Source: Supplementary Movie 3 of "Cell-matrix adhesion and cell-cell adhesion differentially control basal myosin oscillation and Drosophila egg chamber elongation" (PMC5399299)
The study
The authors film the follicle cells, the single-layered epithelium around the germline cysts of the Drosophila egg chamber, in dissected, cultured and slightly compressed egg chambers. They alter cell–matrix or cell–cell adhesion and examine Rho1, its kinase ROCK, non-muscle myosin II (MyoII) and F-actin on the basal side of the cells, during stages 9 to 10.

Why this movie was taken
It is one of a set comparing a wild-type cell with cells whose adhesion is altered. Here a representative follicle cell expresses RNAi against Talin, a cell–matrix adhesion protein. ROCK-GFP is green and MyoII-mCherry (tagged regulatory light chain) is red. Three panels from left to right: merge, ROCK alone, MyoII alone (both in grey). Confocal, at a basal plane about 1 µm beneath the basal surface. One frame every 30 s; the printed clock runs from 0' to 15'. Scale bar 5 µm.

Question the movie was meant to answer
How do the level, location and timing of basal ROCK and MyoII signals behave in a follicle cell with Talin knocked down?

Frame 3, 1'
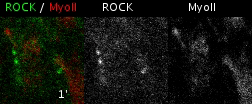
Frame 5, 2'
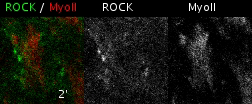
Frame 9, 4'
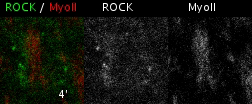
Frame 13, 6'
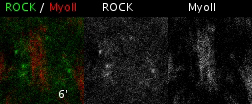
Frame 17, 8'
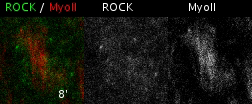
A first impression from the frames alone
Medial myosin assembles, reloads and persists without a resolvable medial ROCK patch. Seen: the MyoII band builds at 1-2.5', regrows at 5-5.5', peaks higher at 8.5-9' and stays bright to 15', while ROCK is mostly edge foci and only a near-noise haze appears mid-cell near 8'. Known: in normal cells ROCK spreads to the medial cortex about 1 min before MyoII (PMC5865161). Inference: without Talin, medial myosin may be fed by low diffuse ROCK, by slow dephosphorylation, by another kinase or by actin-based capture. The local ROCK patches at 11' and 13' are detectable in the same imaging, so a medial patch of that strength should have been visible.

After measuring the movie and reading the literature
Faint broad ROCK accompanies myosin without Talin
In the one filmed fly egg-chamber cell lacking the adhesion protein Talin, the central myosin band grows without a bright patch of its activating enzyme ROCK, but its largest rise (1 of 3) comes with a faint, broad ROCK rise, and the authors already plot myosin rising while ROCK drifts down in what appears to be the same cell.

Normally a follicle cell's basal myosin pulse follows a wave of the kinase ROCK from the cell edge to its middle. The first reader proposed that a Talin-depleted cell builds and keeps medial myosin with no resolvable medial ROCK.

What is seen: the myosin band builds by 2', has a shoulder at 5.5', crests at 8.5' and stays bright. Bright ROCK sits in edge foci that fade, and no dense medial cloud appears like the wild type's.

The stronger claim, that medial ROCK does not rise, fails for one of three builds. In a medial mask ROCK goes from 26-27 to 31.6 at 7-8.5' and back to 27.6, with frame noise 1.4. In the region where myosin grows the rise is 26%, but it is broad: displaced regions in the cell rise almost as much. For the first build a 14% rise may come from the edge foci, since regions moved left rise more; the shoulder is unresolved. Over the whole movie the lagged correlation is 0.60 but only p about 0.1, and ROCK does not predict local myosin growth pixel by pixel. These results weaken my own first reading.

The visible patches at 11' and 13' are compact, so they are a poor yardstick for a broad haze. The same analysis in wild type finds a more than threefold ROCK rise, with myosin cresting 1 min later, while the beta-Integrin RNAi cell has a weak, partly panel-wide rise. The Paxillin cell keeps high myosin through a ROCK trough, so the late plateau is not specific to Talin loss.

Focal plane matters: in published stacks medial ROCK is faint by 0.5-1 um in control, and the movie is taken near 1 um, so a patch outside the plane is possible.

The source paper already plots the result. Fig 2h shows, in what appears to be this cell, myosin crests near 2, 9 and 14 min over a falling ROCK trace. Fig 2g reports both reduced in 16-20 samples, and active ROCK restores myosin in Talin RNAi cells. Integrin-null cells are known to keep irregular medial pulsing (PMC7263567).

Best reading, about 65%: weakened coupling through low, broad ROCK. That ROCK drives these pulses, and why the plateau lasts, is untested. The claim covers one cell; what is new is one medial measurement.

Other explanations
1. ROCK-independent input (another kinase, actin capture) for some builds: about 15%. For: builds 1 and 2 have no secure ROCK rise. Against: build 3, and active ROCK restores MyoII in Talin RNAi cells (Fig 3e-h), which shows sufficiency only.
2. Medial ROCK missed by focal plane: about 15%, may combine with the main reading. Supplementary Fig 6c stacks show medial ROCK in control strong at the basal layer and faint by 0.5-1 um, while MyoII reaches deeper in Talin RNAi clones; the movie plane is about 1 um. Against: patches at 11' and 13' are seen; wild type shows medial ROCK under the same stated plane.
3. Focus or tilt making the trend: about 10%. Edge ROCK fades as medial MyoII grows, but the right neighbour's MyoII falls 35 -> 20-25, against a uniform shift.
4. Bleed-through: under 5%.
5. GFP bleaching of the ROCK trend: possible, whole-cell ROCK 1.0 -> 0.76; correction is stated for analysis, unclear for the movie.
6. Late plateau by slow MyoII loss: untested. Published recovery half-times, MyoII 60 +/- 30 s, ROCK 15 +/- 7 s, are too short alone for 5 min.
(Rivals 4-6 concern parts of the signal; figures are not exclusive.)

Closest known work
Nearest: PMC5399299 (source, opened): Fig 2h plots the same decoupled trends, whole-cell; left as new is only a medial-mask measurement of one cell. PMC5865161 (opened in passages): normal cells, ROCK leads MyoII by nearly 1 min and flows from the edge, phosphatase trails by about 1 min; no Talin depletion in the passages read. PMC7263567 (opened in passages): integrin-null follicle cells keep detached medial fibres that pulse with shorter, more stochastic periods, myosin down 40%; no ROCK in the passages found. PMC4759631 (opened in passages): Flw phosphatase controls initiation and period; no Talin in the passages read. PMC4825652 (search abstract only, not opened): Drak phosphorylates MRLC in cellularization.

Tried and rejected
My first claim that 2 of 3 builds have a secure ROCK rise: withdrawn after displaced-region and time-shift nulls. Correlation as strong evidence: withdrawn (5 of 30 rolls; short rolls overlap the real alignment, but phase-randomised p = 0.10 agrees). z of 2.9-4.1 for build 1 used chosen frames and is not corrected. Fixed mask misses the left-shifted first band. Pixelwise lag map peaks at 0-0.5 min (0.34), but ROCK against later MyoII growth is negative, -0.03 to -0.20, against a local feed-forward reading. Bottom and top mask halves differ: best lagged correlation 0.53 bottom, 0.34 top, where the maximum is at negative lag. Frame repeats and saturation: none, below 0.01%. Drift estimate failed in the first frames.

